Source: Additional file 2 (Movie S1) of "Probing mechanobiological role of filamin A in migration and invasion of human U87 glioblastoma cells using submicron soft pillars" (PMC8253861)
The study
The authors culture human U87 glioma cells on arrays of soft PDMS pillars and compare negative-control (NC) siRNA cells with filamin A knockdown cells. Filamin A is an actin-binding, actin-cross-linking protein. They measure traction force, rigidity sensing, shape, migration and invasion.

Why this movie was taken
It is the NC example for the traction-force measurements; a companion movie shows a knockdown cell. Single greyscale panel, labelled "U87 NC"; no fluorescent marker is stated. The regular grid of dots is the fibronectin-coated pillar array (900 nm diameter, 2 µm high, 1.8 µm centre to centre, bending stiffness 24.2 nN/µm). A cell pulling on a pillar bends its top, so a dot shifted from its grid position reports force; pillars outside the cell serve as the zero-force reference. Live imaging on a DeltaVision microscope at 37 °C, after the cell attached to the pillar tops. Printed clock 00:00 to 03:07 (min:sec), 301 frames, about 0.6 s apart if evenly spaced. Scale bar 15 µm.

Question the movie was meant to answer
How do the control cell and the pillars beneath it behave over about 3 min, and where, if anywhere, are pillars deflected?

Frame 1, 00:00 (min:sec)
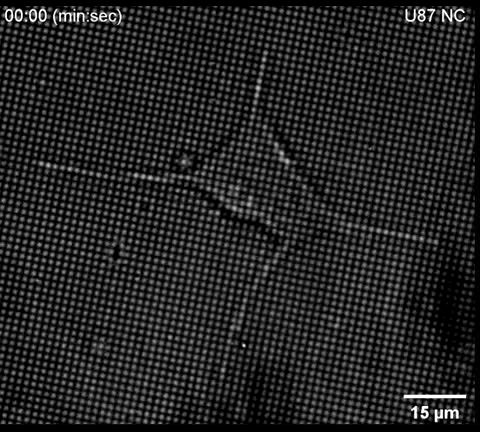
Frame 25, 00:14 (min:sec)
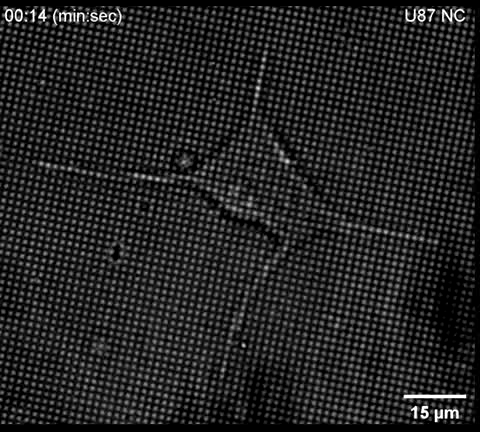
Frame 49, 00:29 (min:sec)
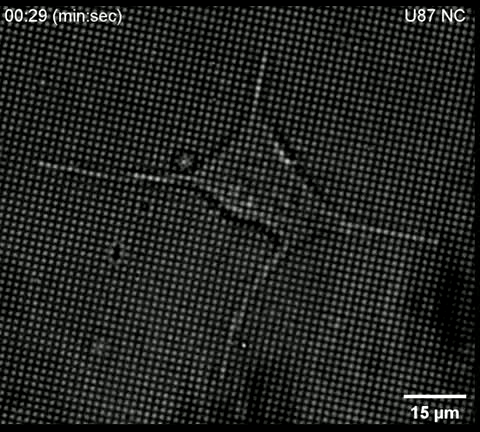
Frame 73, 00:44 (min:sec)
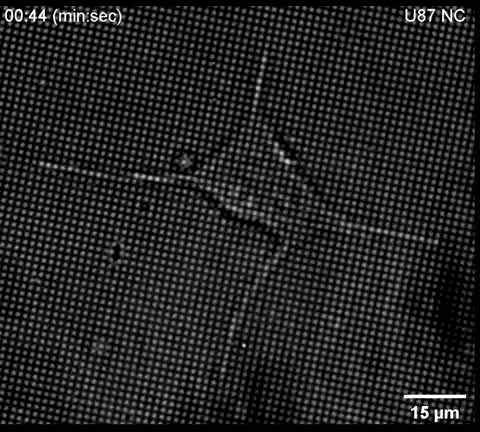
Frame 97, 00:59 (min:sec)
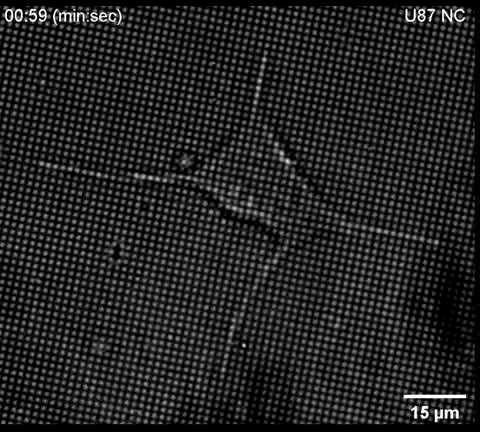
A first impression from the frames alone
The cell displaces pillars along its concave arcs but hardly at all under its arms. Seen: the outermost pillar row of the long concave edge is shifted about 0.3–0.6 µm toward the body, the opposite edge about 0.2–0.35 µm, and the arc between the upper and far side arms about 0.2–0.25 µm. Pillars beneath the arms average under about 0.05 µm. Established: in many adherent cells the arcs are tension-bearing bundles that end on adhesions at the extended corners, so the strongest traction would be expected at arm roots or tips. Inference: edge bundles may pull directly on adhesions spaced along the arc, leaving the arms as low-tension extensions. This matters for a filamin A study because it shows where cross-linked actin would carry load. Refraction at the margin could exaggerate the pattern.

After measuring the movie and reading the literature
Pillar spots shift at cell edges, not arms
In one control glioma cell the pillar spots along all four inward-curving edges look pulled inward while spots under its four thin arms stay nearly in place, but a drifting particle shifts spots in much the same way, so most of this pattern may be light bending at the cell rim, with force still possible along one edge.

The tests that would decide this (fluorescent pillar tops, cell removal, myosin inhibition) cannot be run on the movie. The control that can be run, objects with no cell attached, went largely against reading the shifts as force.

The observation itself holds, in one cell. Along all four concave edges the pillar spots lie inward of a grid fitted off the cell: means of 0.40, 0.23, 0.19 and 0.13 µm in the first micrometre, against off-cell noise of 0.03. Along the axes of all four arms the mean is at most 0.04 µm, although the lower arm's tip has five spots at 0.09-0.14 and magnitudes there and under the left arm are higher. The pattern is steady for three minutes and survives changes in grid fit.

Whether the pillars themselves bend is another matter. A particle drifting through this movie draws adjacent spots toward it by 0.14-0.27 µm, in five of five windows, and the effect travels with it. Six of seven debris objects in the knockdown movie do the same. A model in which the cell merely bends light, with no force, follows the body's pattern with r=0.76, and its scale matches the particle's (0.36 against 0.25-0.45). On that scale optics explains about two thirds of the longest arc, nearly all of two others and half of the fourth.

Optics alone is not sufficient either. The same model fails beside three of three informative arms, and five of fifteen spots on the longest arc exceed the largest shift seen at debris. Particle, arm and body sit at different heights, so no calibration is exact. I put optics as the main cause at about 60% overall, and about even on the longest arc.

The proposed mechanism, bundles pulling on adhesions spaced along the arc while arms stay slack, is untested here. The paper's own images cut both ways: an NC cell has strong actin along its concave edges (Fig. 5B), but paxillin on glass gathers at the corners, with little along those edges (Fig. 4A). The knockdown cell is round, so nothing bears on filamin.

The source paper already reports centripetal deflection and plots inward arrows at margins, one of them concave. Tension in concave arcs is known from other cells. What is left is a contrast in one cell and a caution: in this imaging, an apparent deflection of 0.2 µm (about 5 nN, above the paper's NC mean of 2.7 nN) can arise beside an object with no cell. Whether the paper's force maps used this imaging mode is not stated.

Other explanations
1. Real pull normal to the concave edges, by edge bundles or cortical contraction (about 40% as the main cause overall; about 50% on A). For: A's size, arm-flank failure of the optical model, steep decay, the paper's inward arrows at margins, strong edge actin in an NC cell. Weak: vectors over the body nearly cancel (13% residual), but a closed lens would do so too. Against: the debris controls; paxillin in NC cells on glass clusters at corners with little along concave edges.
2. The reader's version, adhesions spaced along the arc with slack arms (about 15%): no adhesion marker here; Fig. 4A points the other way, though on glass rather than pillars.
3. Arms pull but do not grip the tops, or their force is below about 0.04 µm (about 1 nN): cannot be separated from slack arms.
4. Centroid bias from a smooth brightness gradient: at most 0.05 µm in simulation; rejected as the whole cause.
5. Grid distortion, drift, noise: rejected.

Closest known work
Nearest: PMC8253861 (opened, source): same cells and pillars, inward deflection at margins already plotted; left as new is only the arc-versus-arm contrast in one cell, whose force meaning is unproven.
PMC8391736 (opened, passages): concave actin arcs explained by line tension balancing cortical tension, values credited to Bischofs 2009 (not opened). Arcs there span between adhesions; here the spot shift lies along the arc.
PMC4352062 (opened, passages): U2OS traction model; ventral stress fibres under more tension than dorsal fibres or transverse arcs, anchored at adhesions. No thin arms.
PMC4309897, PMC2581916 (abstracts only): epithelial gap edges; fibroblast spreading.
One search for rim refraction in pillar assays found nothing matching, which is not evidence that none exists.

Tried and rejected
Centroid-gradient bias. Force pulses (steady). Traction at arm roots or tips (none clear except a weak lower-arm tip signal). Force balance as a discriminator. Pure light-bending model (fails at 3 of 3 informative arm flanks). Grid-order artefact. Repeat in the knockdown movie (no arcs). My earlier estimate that optics explains only a third of arc A used the lowest debris slope; the same-movie particle raises it to about two thirds. Ten searches.

